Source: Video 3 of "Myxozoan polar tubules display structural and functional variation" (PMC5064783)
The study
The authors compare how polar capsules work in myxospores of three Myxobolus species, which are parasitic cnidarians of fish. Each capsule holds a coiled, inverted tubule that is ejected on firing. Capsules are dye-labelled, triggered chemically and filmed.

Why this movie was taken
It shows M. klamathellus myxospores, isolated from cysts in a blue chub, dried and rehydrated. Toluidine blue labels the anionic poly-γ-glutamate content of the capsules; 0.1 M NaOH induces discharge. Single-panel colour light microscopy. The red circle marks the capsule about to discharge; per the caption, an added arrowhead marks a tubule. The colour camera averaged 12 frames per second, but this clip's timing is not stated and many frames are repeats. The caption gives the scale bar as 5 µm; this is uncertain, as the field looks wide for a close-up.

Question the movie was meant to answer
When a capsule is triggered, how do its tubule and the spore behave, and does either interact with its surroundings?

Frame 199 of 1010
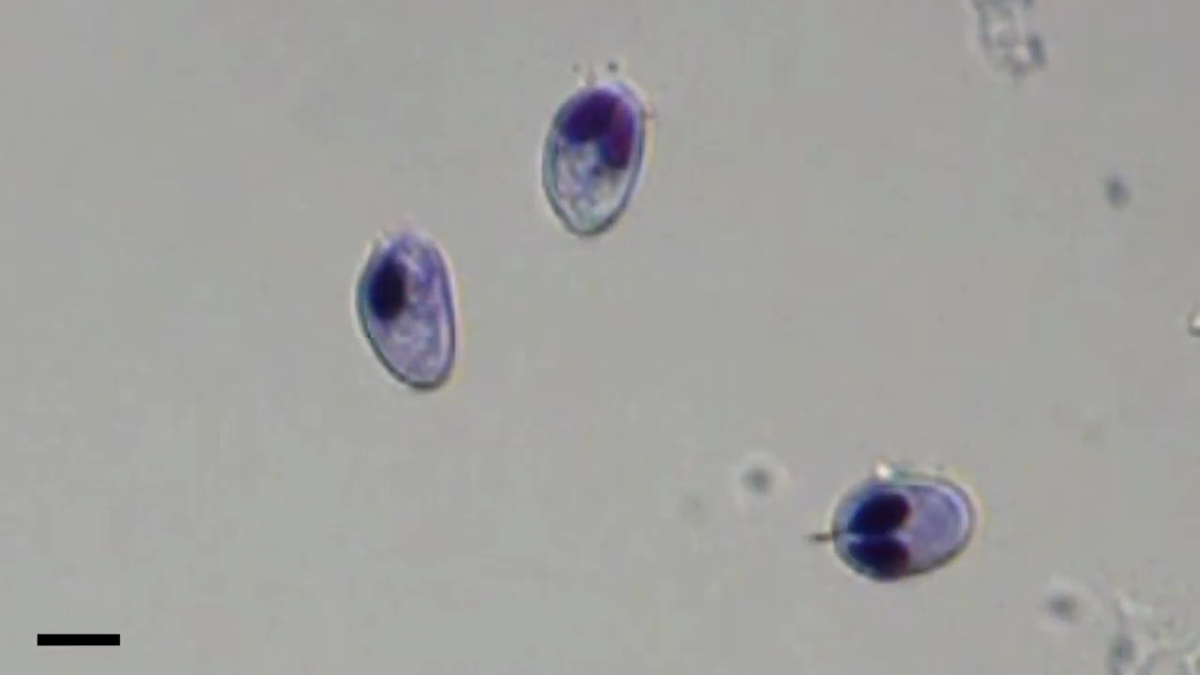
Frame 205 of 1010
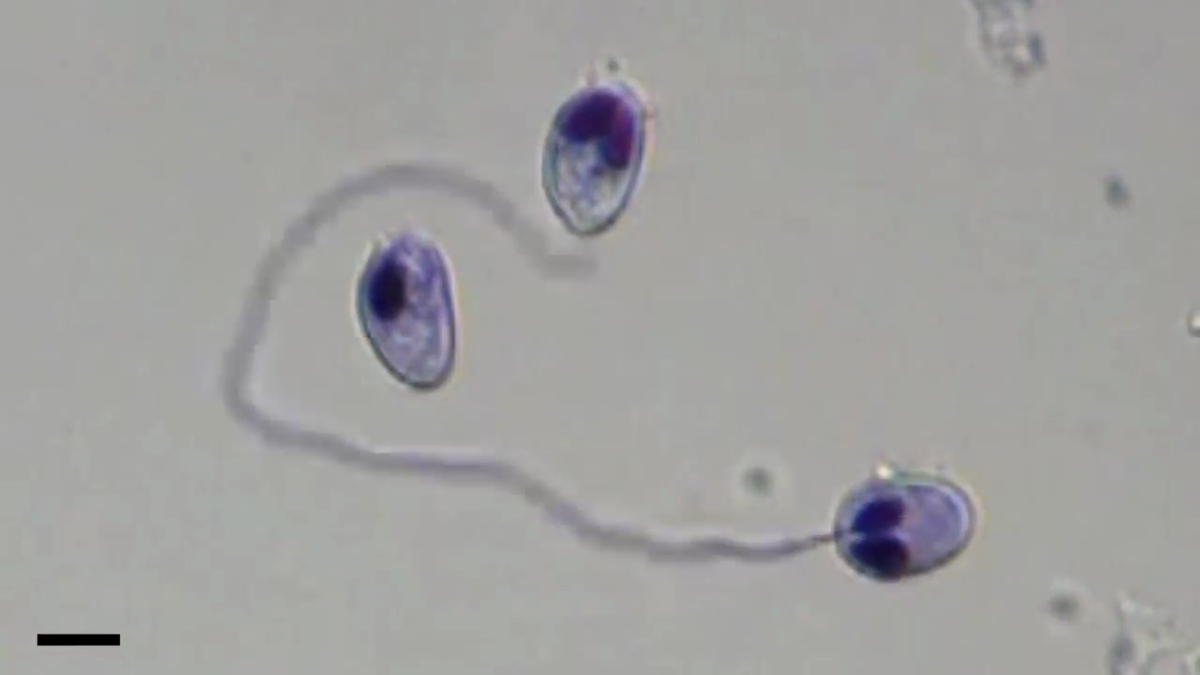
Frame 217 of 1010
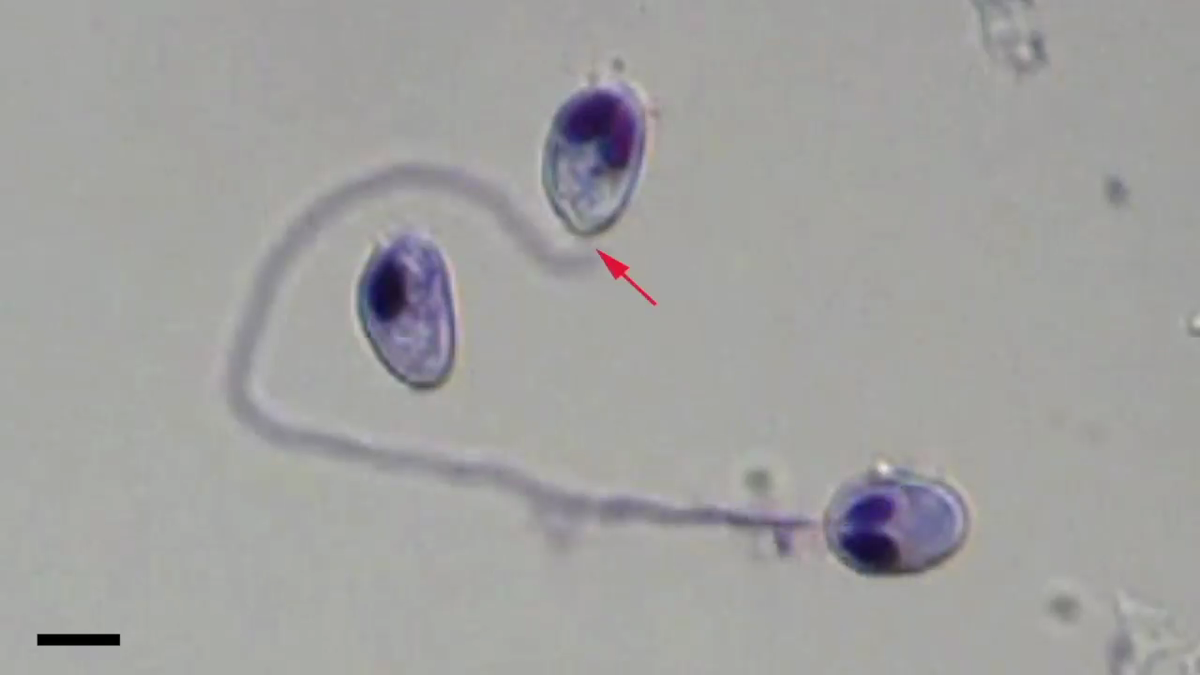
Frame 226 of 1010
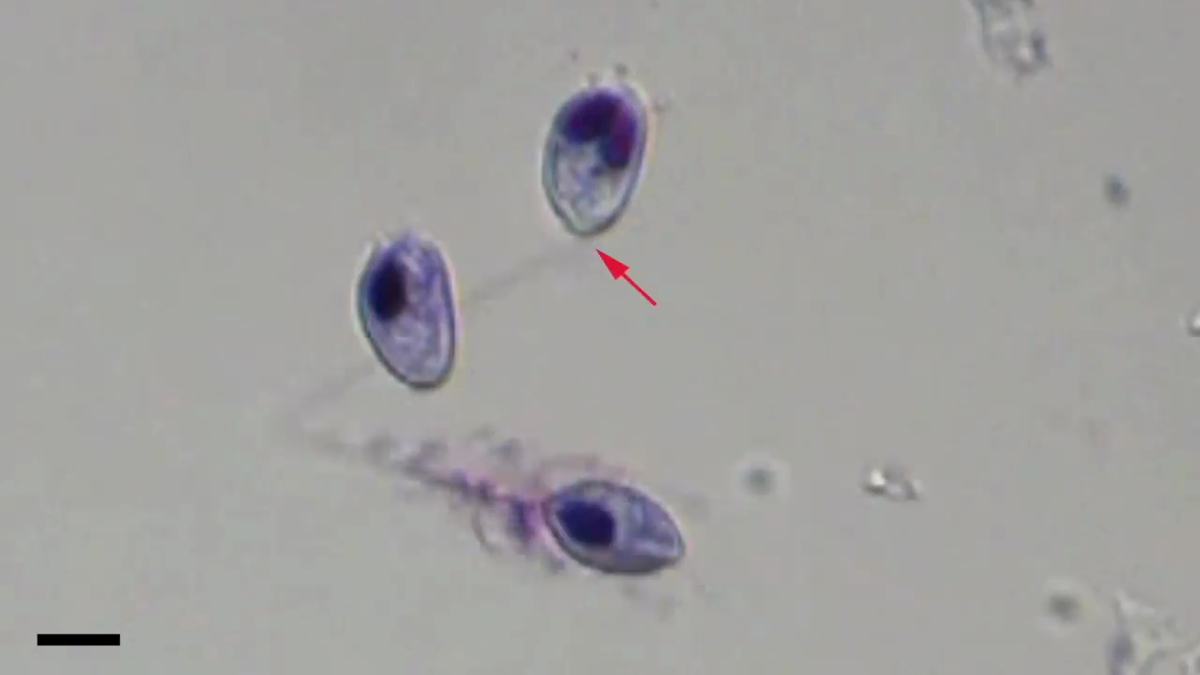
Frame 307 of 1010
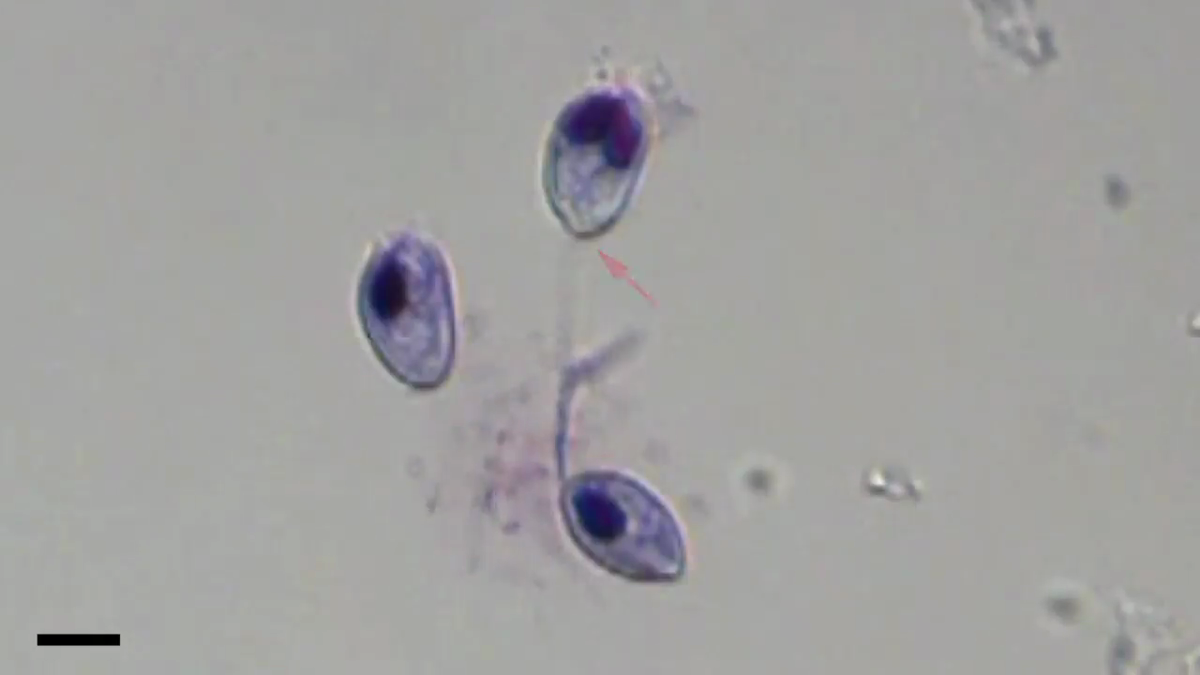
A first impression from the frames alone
Discharged tubule contracts strongly and tows its own spore toward a held far end. The frames show the tubule extended to about eight spore lengths, then the spore advancing about two lengths while the tip stays beside the uppermost spore. By my rough tracing the final path is about 1.6 spore lengths plus a side arm; if the arm is a doubled loop, about 35-40% of the extended length remains. Free particles stay put, so flow does not explain it. A shed, non-living tubule doing work on the spore suggests stored elastic energy in the everted wall (inference). This could bring an infective spore against its host (inference, not tested here).

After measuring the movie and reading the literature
Parasite's fired thread shortens and drags its spore
After a fish parasite's spore fires its long thread, the thread shortens to less than half its length and, in one of nine filmed firings, dragged the spore about two body lengths, which the original paper already reports from this same clip.

Myxozoans are parasitic relatives of jellyfish. Their spores fire a coiled thread, the polar tubule, that can attach the spore to a host. The first reader saw the fired tubule shorten and drag its own spore while the far end stayed beside another spore.

What cannot be tested comes first. No movie holds or frees the tip on purpose, traces the tubule in three dimensions or measures force. So the held tip as cause, and stored elastic energy as the source, remain inferences. One case also shows that a held tip is not necessary: in Video 4, another species, tip and spore both move inward, the spore by more than two lengths.

The observation itself is real. The projected tubule path falls from 1159 px to 634 px and then to about 250 px plus a side arm; 35-39% remains if the arm is a folded loop, 21-22% if it is not. The spore moves 281 px, about two lengths. The left spore and lower-right debris move by less than half a pixel. Upper debris and one speck do shift by 3-11 px, but away from the spore's direction, so flow does not carry it. About five source images cover the event.

Counts narrow the claim. Video 1 holds nine circled discharges, including this one. All nine tubules shorten by eye, but only one spore is towed two lengths; one more shifts about half a length and seven show no clear towing. In Video 2, an enlargement of another Video 1 event, the spore stays within 0.4 px and the free tip retracts to 40%. In Video 5 the spore sits in a clump and stays while the tubule shortens. Contraction is thus general in these films; towing is occasional and probably depends on which end is freer (inference).

The wording "toward the held end" also needs care. The spore runs along its curved tubule, about 41 degrees off the direct line to the tip, and stops before the bend straightens. Drag or sticking along the tubule may share the load (inference). The tip is faint late on and stationary only to about 20 px.

The paper reports the finding fully. It cites this very clip for an anchored tubule pulling the spore toward the anchor point, calls the contraction elasticity and proposes pulling toward the host. Fig. 1b plots the shortening to about 45%. A later Ceratonova paper states the idea as background. Only the directional offset, in one event, is left over.

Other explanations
(1) Only projection or focus changes, length constant: 3D tracing cannot be run. Against it, the spore translates two lengths in plane and Video 2's tubule, in focus for most of its length, retracts to 40%. For it, the distal part here is out of focus, so the final percentage is uncertain. 4%.
(2) Flow or drift carries the spore: tested; no measured object moves with the spore, and the few that shift go the other way. 1%.
(3) Recoil from dye expulsion: the spore moves toward the dye cloud, and 7 of 9 Video 1 spores expel dye without being clearly towed. 3%.
(4) Drag or sticking along the mid-tubule supplies the early reaction, not the tip: fits the 41 degree offset and Video 4. About 50% as a contributor; not exclusive of the best explanation.
(5) Pressure loss or an alkali-induced wall change powers the shortening rather than elastic recoil: not separable. The paper notes contraction in M. cerebralis without dye release, which argues against a need for venting through pores. 30%.

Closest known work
PMC5064783 (opened): the same clip, observation and interpretation, including anchoring, pulling, elasticity and host approach; differs only in giving no displacement or direction for this event. PMC5566210 (passages opened): background says tubules anchor the spore, in some cases contracting for closer contact; its C. shasta tubules lack openings and have a hook-like tip; no towing measured. Refs 20 and 21 of the source were not opened. What is left as new: only the 41 degree offset, in one event.

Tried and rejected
Looked for a tug on the uppermost spore: its whole-crop shift creeps to about 2.3 px but its rear moves only 0.3 px, with new material at its front pole, so no clear tug. Automatic linking of all Video 1 spores gave identity swaps of 50-65 px and was not used for counts; the nine circled events were judged by eye instead. An earlier montage of eight hand-picked spores is superseded. Registration of the faint blob at right failed for lack of contrast. The first scale-bar read merged with the letterbox and was replaced.

